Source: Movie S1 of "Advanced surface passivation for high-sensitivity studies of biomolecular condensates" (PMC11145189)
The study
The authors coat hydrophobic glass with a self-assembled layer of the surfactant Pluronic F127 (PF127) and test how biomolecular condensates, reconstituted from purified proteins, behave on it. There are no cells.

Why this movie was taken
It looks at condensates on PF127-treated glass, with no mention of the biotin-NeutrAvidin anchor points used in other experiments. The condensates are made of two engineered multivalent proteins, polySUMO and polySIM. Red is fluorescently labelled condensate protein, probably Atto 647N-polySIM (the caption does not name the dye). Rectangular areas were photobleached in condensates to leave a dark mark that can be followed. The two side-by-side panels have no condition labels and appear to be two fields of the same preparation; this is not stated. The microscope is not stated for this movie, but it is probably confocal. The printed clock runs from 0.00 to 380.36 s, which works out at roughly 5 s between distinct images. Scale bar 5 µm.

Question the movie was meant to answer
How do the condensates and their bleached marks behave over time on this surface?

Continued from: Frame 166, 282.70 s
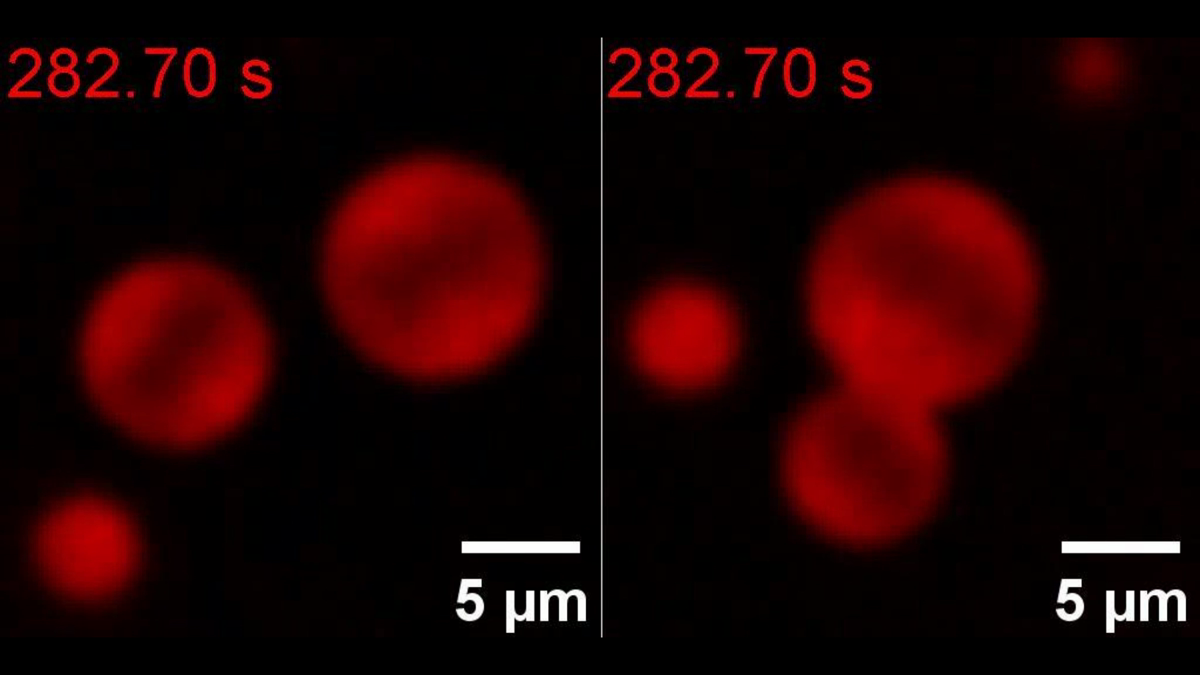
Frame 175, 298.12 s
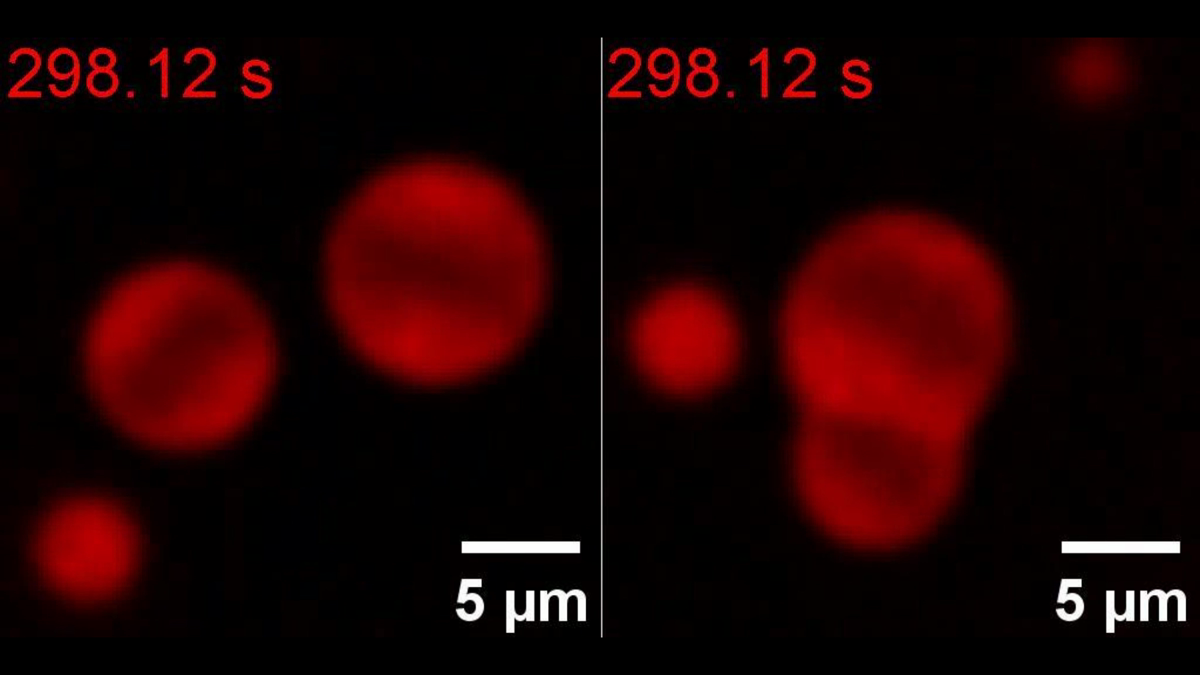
The second field's marked condensates keep fusing, as interfacial tension pulls both SUMO–SIM networks into a more compact body. Their centres close from about 7.5 to 5.5 µm, and the neck widens from roughly 4.5 to nearly 7 µm, about the smaller condensate's diameter. This progressive widening strengthens fusion over overlap in depth, although a notch remains on one side. Being larger, the pair relaxes more slowly than the earlier one, as expected when flow time grows with size.

Unbleached protein from the larger condensate presses into the junction and meets the smaller one's bleached region along a still-visible boundary. The droplets thus join their outlines well before their molecules mix. The larger does most of the moving, though drag alone would favour the smaller; weak surface contact may hold the smaller, or flow may push the larger.

In the first field, the largest condensate turns about 40–45° clockwise, while its neighbour rocks counterclockwise and back, still uncoupled.

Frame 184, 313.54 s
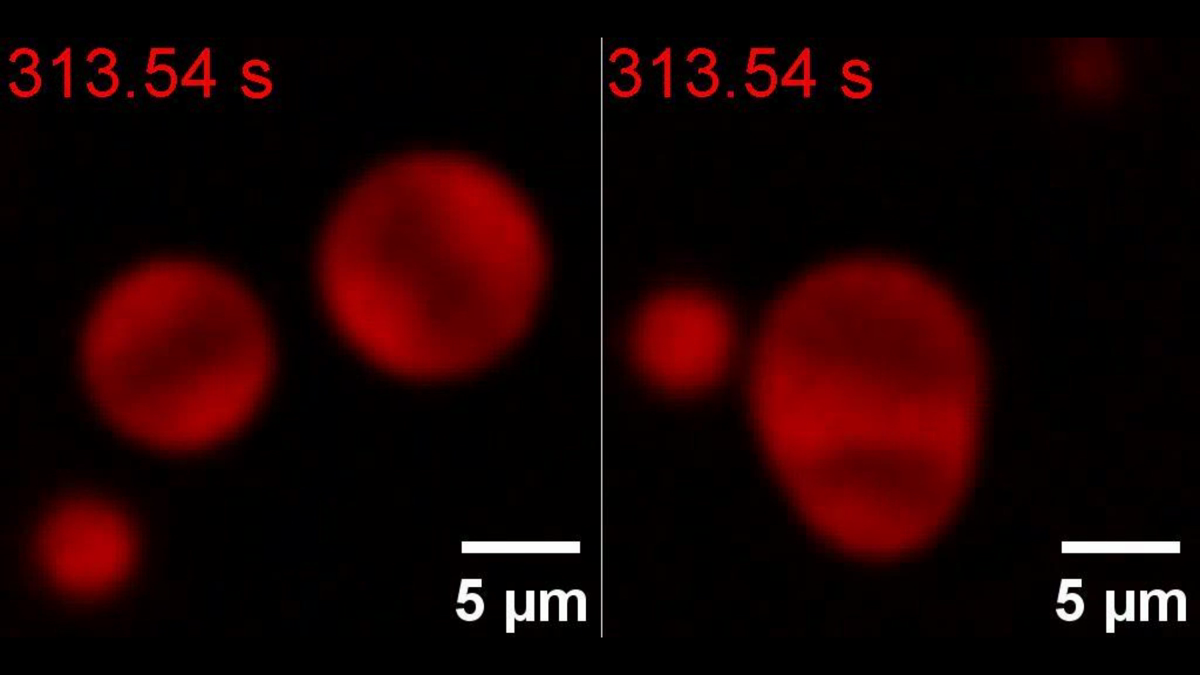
The second field's fusing condensates have lost the notch between them and become one egg-shaped body, settling that this is fusion rather than overlap in depth. The outline is smooth by about 308 s. The body shortens from about 14.5 to 13 µm, while its narrow half broadens. Its tighter curvature there should raise the pressure, so interfacial tension keeps pushing the SUMO–SIM network toward a sphere.

The bleached marks show this flow: the smaller condensate's band flattens into a shallow arc, and both bands swing nearly perpendicular to the fusion axis, as expected if protein is compressed lengthwise and spreads sideways. Unbleached protein still separates them, so shape relaxation continues to outpace mixing. The narrow end hardly moves while the broad end advances about 2 µm, keeping weak attachment of the smaller partner possible.

In the first field, the largest condensate turns another 45° or so clockwise, beyond thermal expectation in water; its neighbour's 15–20° net clockwise turn could be thermal.

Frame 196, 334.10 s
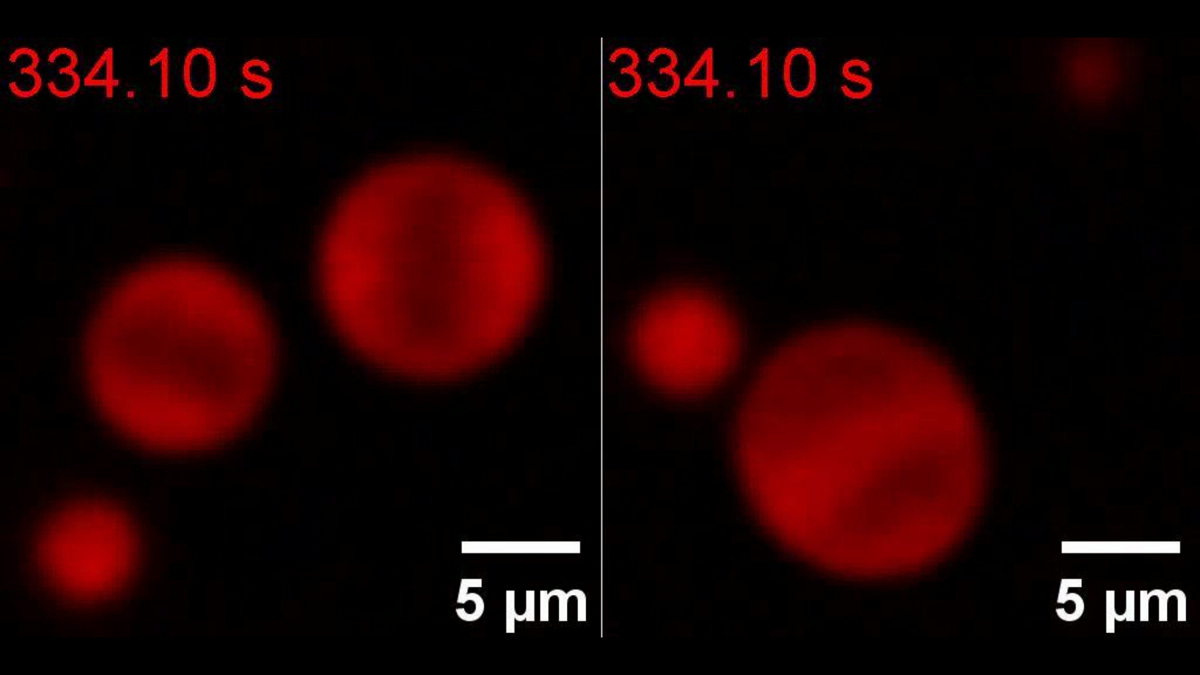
The second field's fused condensate becomes nearly spherical, so interfacial tension has largely completed the shape change. Its length-to-width ratio falls from about 1.3 to below 1.1, quickly until 324 s and then more slowly as little excess surface remains. From first neck to near-round takes about 50 s, longer than for the smaller pair and consistent with flow of about two seconds per micron at both sizes.

Both bleached regions still lie on either side of unbleached protein, roughly 310 s after bleaching: the SUMO–SIM network has flowed into one body before its chains have mixed. The body also turns about 40–45° counterclockwise, its former narrow end swings sideways and its centre moves about 2 µm, which weakens the idea that the smaller partner was anchored to the PF127 surface. It passes within roughly half a micron of the nearby unmarked droplet, which stays in place and separate, so close approach alone does not ensure fusion.

In the first field, the largest condensate turns about 40° clockwise and its neighbour about 50°; shared flow is possible, though they turned independently before.

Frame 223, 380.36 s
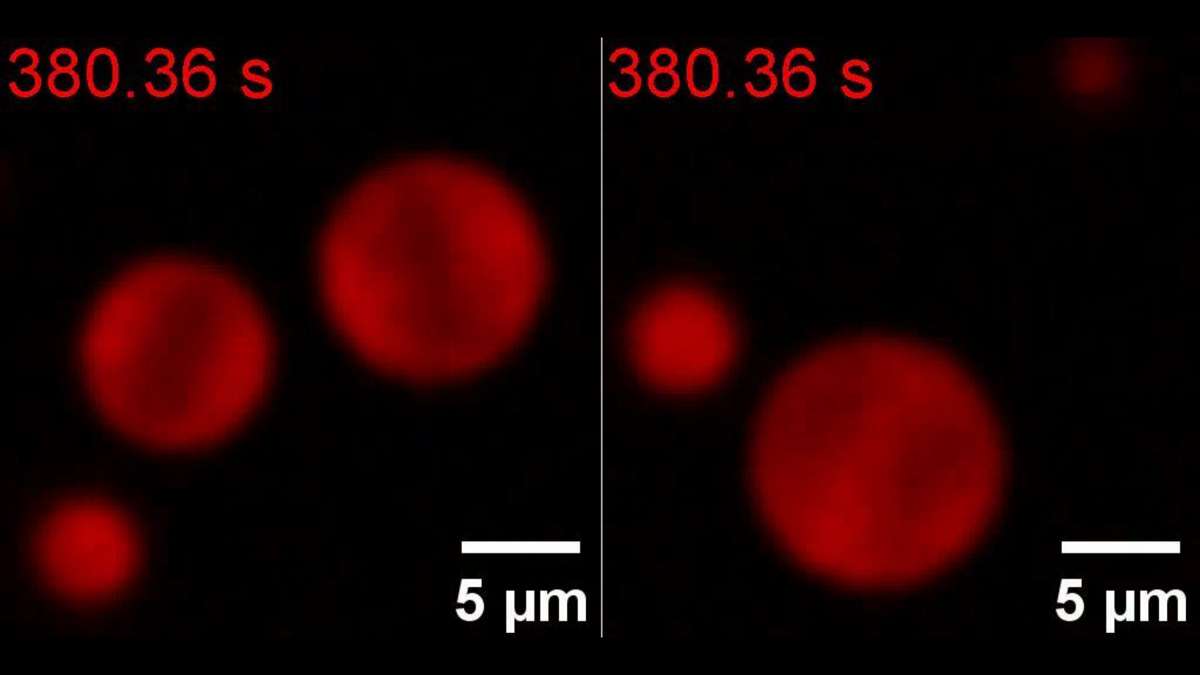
The second field's fused condensate finishes rounding: its outline is circular within measurement by about 365 s, so interfacial tension has removed the excess surface. Both bleached regions fade more here than in the unfused droplets. Probably fusion compressed them into thinner layers, giving SUMO-SIM chains less distance to mix across, though out-of-plane tilt could also hide them. The paler stripe between them rocks back clockwise by about 15° until 355 s, then turns about 45° counterclockwise, so the large body is still not locked to the PF127 surface.

In the first field, the largest condensate turns nearly half a turn clockwise at a fairly steady rate, against about 20° expected thermally in water. Its neighbour turns about 90° the same way, but in bursts, nearly stopping from 355 to 370 s. The matching direction makes shared flow likelier; weak intermittent contacts could explain the pauses.

These bands remain visible about 355 s after bleaching, widened and partly refilled, most at their ends by the droplet surface. Lateral spreading corresponds to roughly 0.001 to 0.003 µm²/s, and slow exchange with the dilute phase probably adds the rest. Across the movie, the condensates flow and fuse as liquids and turn on the glass, while internal diffusion stays slow.

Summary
PolySUMO and polySIM form droplets held together by many weak, reversible SUMO-SIM bonds. The bonds let the network flow, interfacial tension rounds it, and the PF127 brush should limit sticking to glass. The droplets stayed round and nearly in place until bleaching marked four of them by about 26 s. The marks then showed whole-body turning. The first field's largest droplet turned counterclockwise until about 108 s, wavered, and turned mostly clockwise from about 242 s to the end. Its marked neighbour usually turned independently. A small droplet reached an unmarked one by 206 s and fused with it, becoming round by about 240 s. In the second field, the larger marked droplet moved abruptly at 267-272 s, touched the smaller one, formed a neck by 278-283 s, lost its notch by 308 s and was round by about 365 s. The unfused droplets' bands blurred but were still visible at 380 s, so the network flowed into new shapes, at about two seconds per micron, faster than its chains mixed across microns.

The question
The movie answers this partly. It clearly shows condensates on PF127-treated glass turning as bodies and sometimes moving and fusing, while their marks rotate with them and slowly blur. The 26 and 57 s frames show distinct bands and early rotation, 262 s shows surviving bands, 283-334 s shows marked droplets fusing, and 380 s shows faded marks. This argues against firm, broad adhesion for the droplets that turned or moved. It does not exclude weak or intermittent contact: the two unmarked droplets of about 5 µm stayed within about half a micron of where they started, and one large marked droplet barely turned until about 267 s. The companion Movie S2 gives a comparison. There, without anchors, condensates 3-4 µm across move about 1-1.4 µm in 5 s; with anchors at 1 µg/ml or more, nearly all stay within about 0.05 µm. The unmarked droplets here move only about 0.05-0.1 µm in 5 s, so some residual attachment in these fields is likely. There is no untreated glass, contact-angle view or flow measurement, so the effect of PF127 itself remains untested here.

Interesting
First, the bands refilled faster at their ends by the droplet surface than in their middles, while the unbleached caps faded no more than unmarked droplets did. Diffusion inside a closed droplet should not fill the ends first, so slow exchange with the dilute phase is likely. I am fairly sure of the pattern and less sure of the cause. Movie S4 follows one mobile and one nearly immobile polySIM molecule, so a single diffusion rate may hide a mixture. Bleaching whole droplets and following recovery in three dimensions would test exchange.

Second, the first field's largest droplet turned by about 25° in a typical 5 s step, against roughly 7° from thermal torque in water, and reversed direction. Untethered FUS condensates also turn, by up to about 73° and persistently, and laser-driven convection has been raised as a possible contributor to condensate motion [PMC12262706]. Local flow, perhaps with intermittent contacts, is likely here but unproven. Tracer beads in a sealed chamber, with varied laser power, would test flow and heating.

Third, during fusion the marks flattened across the fusion axis and then faded more than in unfused droplets. Fusion may speed mixing by thinning layers. I am confident of the deformation and moderately confident of the fading; tilt could mimic it. Confocal stacks of fusing and unfused marked droplets, matched for size, would separate these.

